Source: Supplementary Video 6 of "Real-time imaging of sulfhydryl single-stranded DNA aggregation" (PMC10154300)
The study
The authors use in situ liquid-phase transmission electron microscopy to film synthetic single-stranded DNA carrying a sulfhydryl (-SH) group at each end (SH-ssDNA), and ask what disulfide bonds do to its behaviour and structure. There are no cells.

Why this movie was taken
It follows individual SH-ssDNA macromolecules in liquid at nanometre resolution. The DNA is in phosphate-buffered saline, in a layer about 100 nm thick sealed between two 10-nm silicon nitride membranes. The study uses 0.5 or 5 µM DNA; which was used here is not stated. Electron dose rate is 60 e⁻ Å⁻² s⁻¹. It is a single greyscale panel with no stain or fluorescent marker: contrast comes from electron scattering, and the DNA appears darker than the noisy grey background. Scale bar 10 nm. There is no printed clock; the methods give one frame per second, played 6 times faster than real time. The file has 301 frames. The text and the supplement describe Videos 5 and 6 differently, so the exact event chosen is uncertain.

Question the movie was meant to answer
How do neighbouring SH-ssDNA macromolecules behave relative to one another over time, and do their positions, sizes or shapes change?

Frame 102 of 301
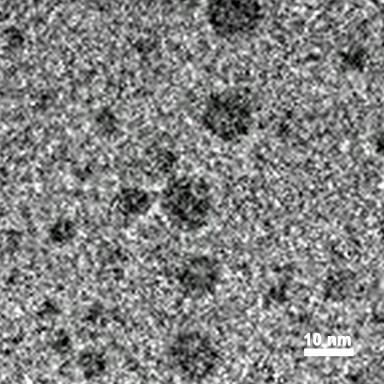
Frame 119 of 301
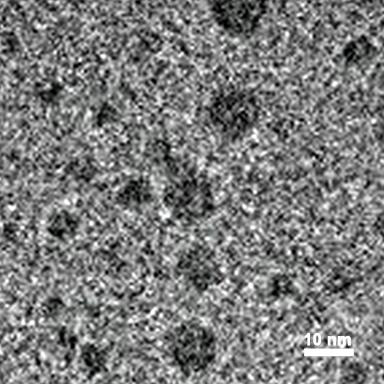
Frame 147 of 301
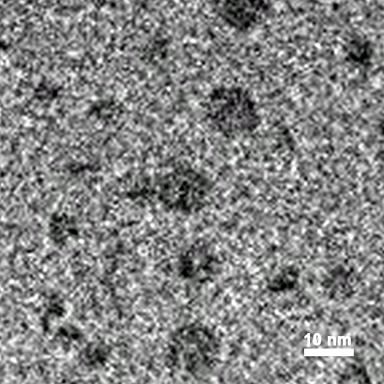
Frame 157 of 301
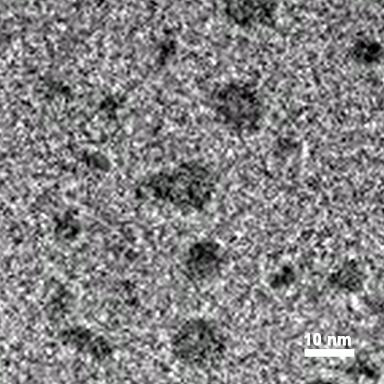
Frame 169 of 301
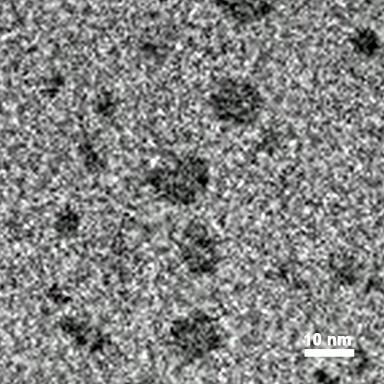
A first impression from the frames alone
One SH-ssDNA body takes in two separate neighbours in turn and stays joined. Seen: for about 110 s both neighbours stand apart from the central body. The upper one then becomes a trail (frames 119-121) and is gone by about 129-138. The side one is bridged by frame 138, forms a wedge at 146-157 and is within an oval by 181. No gap reopens through frame 301. The central body shifts about 3 nm toward the lost partners relative to the other large bodies, which fading or desorption of the neighbours would not produce. Inference: real coalescence of strands. Disulfides could lock it, but entanglement, beam-made crosslinks or adhesion are equally compatible with the images.

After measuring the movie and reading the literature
Large DNA clump absorbs two neighbours in turn
In liquid, one roughly 10-nm DNA clump joins first with a small clump above it and then with one beside it and rounds into a single, slightly larger clump; the paper itself shows and plots this event.

The event is real, and the paper already shows it. But the first reader's own decisive test, conservation of dark signal, came out against complete fusion. The three separate bodies sum to 9.2 units and the central one alone to 5.2; the joined body has 6.4. About 30% of the partners' share is still visible, or from 10% to 80% depending on which large body is the reference. This test is weak, because signal per area is nearly equal in small and large bodies, so darkness is not a simple measure of mass. It cannot be improved without tilt or calibrated contrast.

What is seen: after drift correction, the central body becomes continuous with the top one from around frame 102 and with the side one by about 136. It forms a wedge at 146-152, an oval by about 182, and stays single to the end. It shifts 2.8-3.0 nm toward its partners, more than 7 of 7 other bodies, though those moved up to 2.2 nm. All 6 isolated small bodies that I followed are still there afterwards, so plain fading is not the rule among those. A lower-left pair takes the same course, as does one pair in Video 5. All 3 joined bodies measured end at about 72-85% of their summed area.

What is inferred: coalescence followed by rounding is the best account, at about 80%, perhaps with some strands lost. Overlap at different depths is unlikely but not excluded by a single view. A compact-globule volume rule fits 2 of 3 joined areas; the third, in Video 5, forms a visible ring, which speaks against it.

What is untested: the bond. Disulfide exchange, entanglement, adhesion and beam-made crosslinks all fit. The thiol-free movie is too low in magnification to be a control for joins. The paper's bulk gel supports thiol-dependent aggregation in general, not the bond in this event; a reviewer raised beam crosslinking.

Novelty: Figure 4d shows this exact trio, and 4e-f plot its distances and sizes. The text cites the movie and notes the wedge. Metal particles join the same way in liquid-cell TEM. What remains are small notes: the joins are sequential, not 'simultaneous', and figure times imply about five frames per second, so the separate phase lasts about 20 s rather than 110 s. Low interest.

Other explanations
1. Partial fusion, with many strands lost to solution or out of focus (about 14% as the main account; not excluded as a companion). For: about 60-70% of the partners' signal is missing. Against: each partner moves in as a bridge and wedge; 115 nm2 remains at 146-152.
2. Projection overlap at different depths (about 4%). For: single view, 100-nm layer; overlap hides area. Against: elongated shape relaxes to round, no separation for more than 120 frames; overlap should keep the summed signal if contrast adds. No tilt test possible.
3. Partners fade or desorb beside an unchanged body (about 2%). For: relative to the upper control the joined body gains only 8% signal and 14% area. Against: necks, shift, 6 of 6 followed small bodies persisting.
4. Drift, averaging or compression artefact (<1%): separate bodies stay separate under the same processing.
5. Beam-made crosslinks instead of disulfides as the bond: untested; raised by a peer reviewer, judged negligible by the authors.

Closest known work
Nearest: PMC10154300 (opened; the source): same movie, same event, distances and sizes plotted. Left as new: only the signal and area bookkeeping, which is inconclusive, and timing notes.
PMC9307684 (opened passages): liquid-cell TEM of Pt and Pd particles joining repeatedly through necks and reshaping; same shapes, but metal.
PMC3502471 and PMC11656691 (abstracts only): gold particles fusing under the beam. Searches in checks found no other DNA case.

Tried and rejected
Fixed-mask signal sum: also fell steeply after frame 180; depends on background and bright fringes, so per-body segmentation was preferred, which still shows a loss. Local-centroid tracker: gave a larger shift because it is biased by nearby partners; replaced by segmented centroids. My earlier statement that isolated small bodies fade was an impression; the 6 followed did not. Joins were not counted in Videos 1 and 3 because of resolution, or in Video 4.

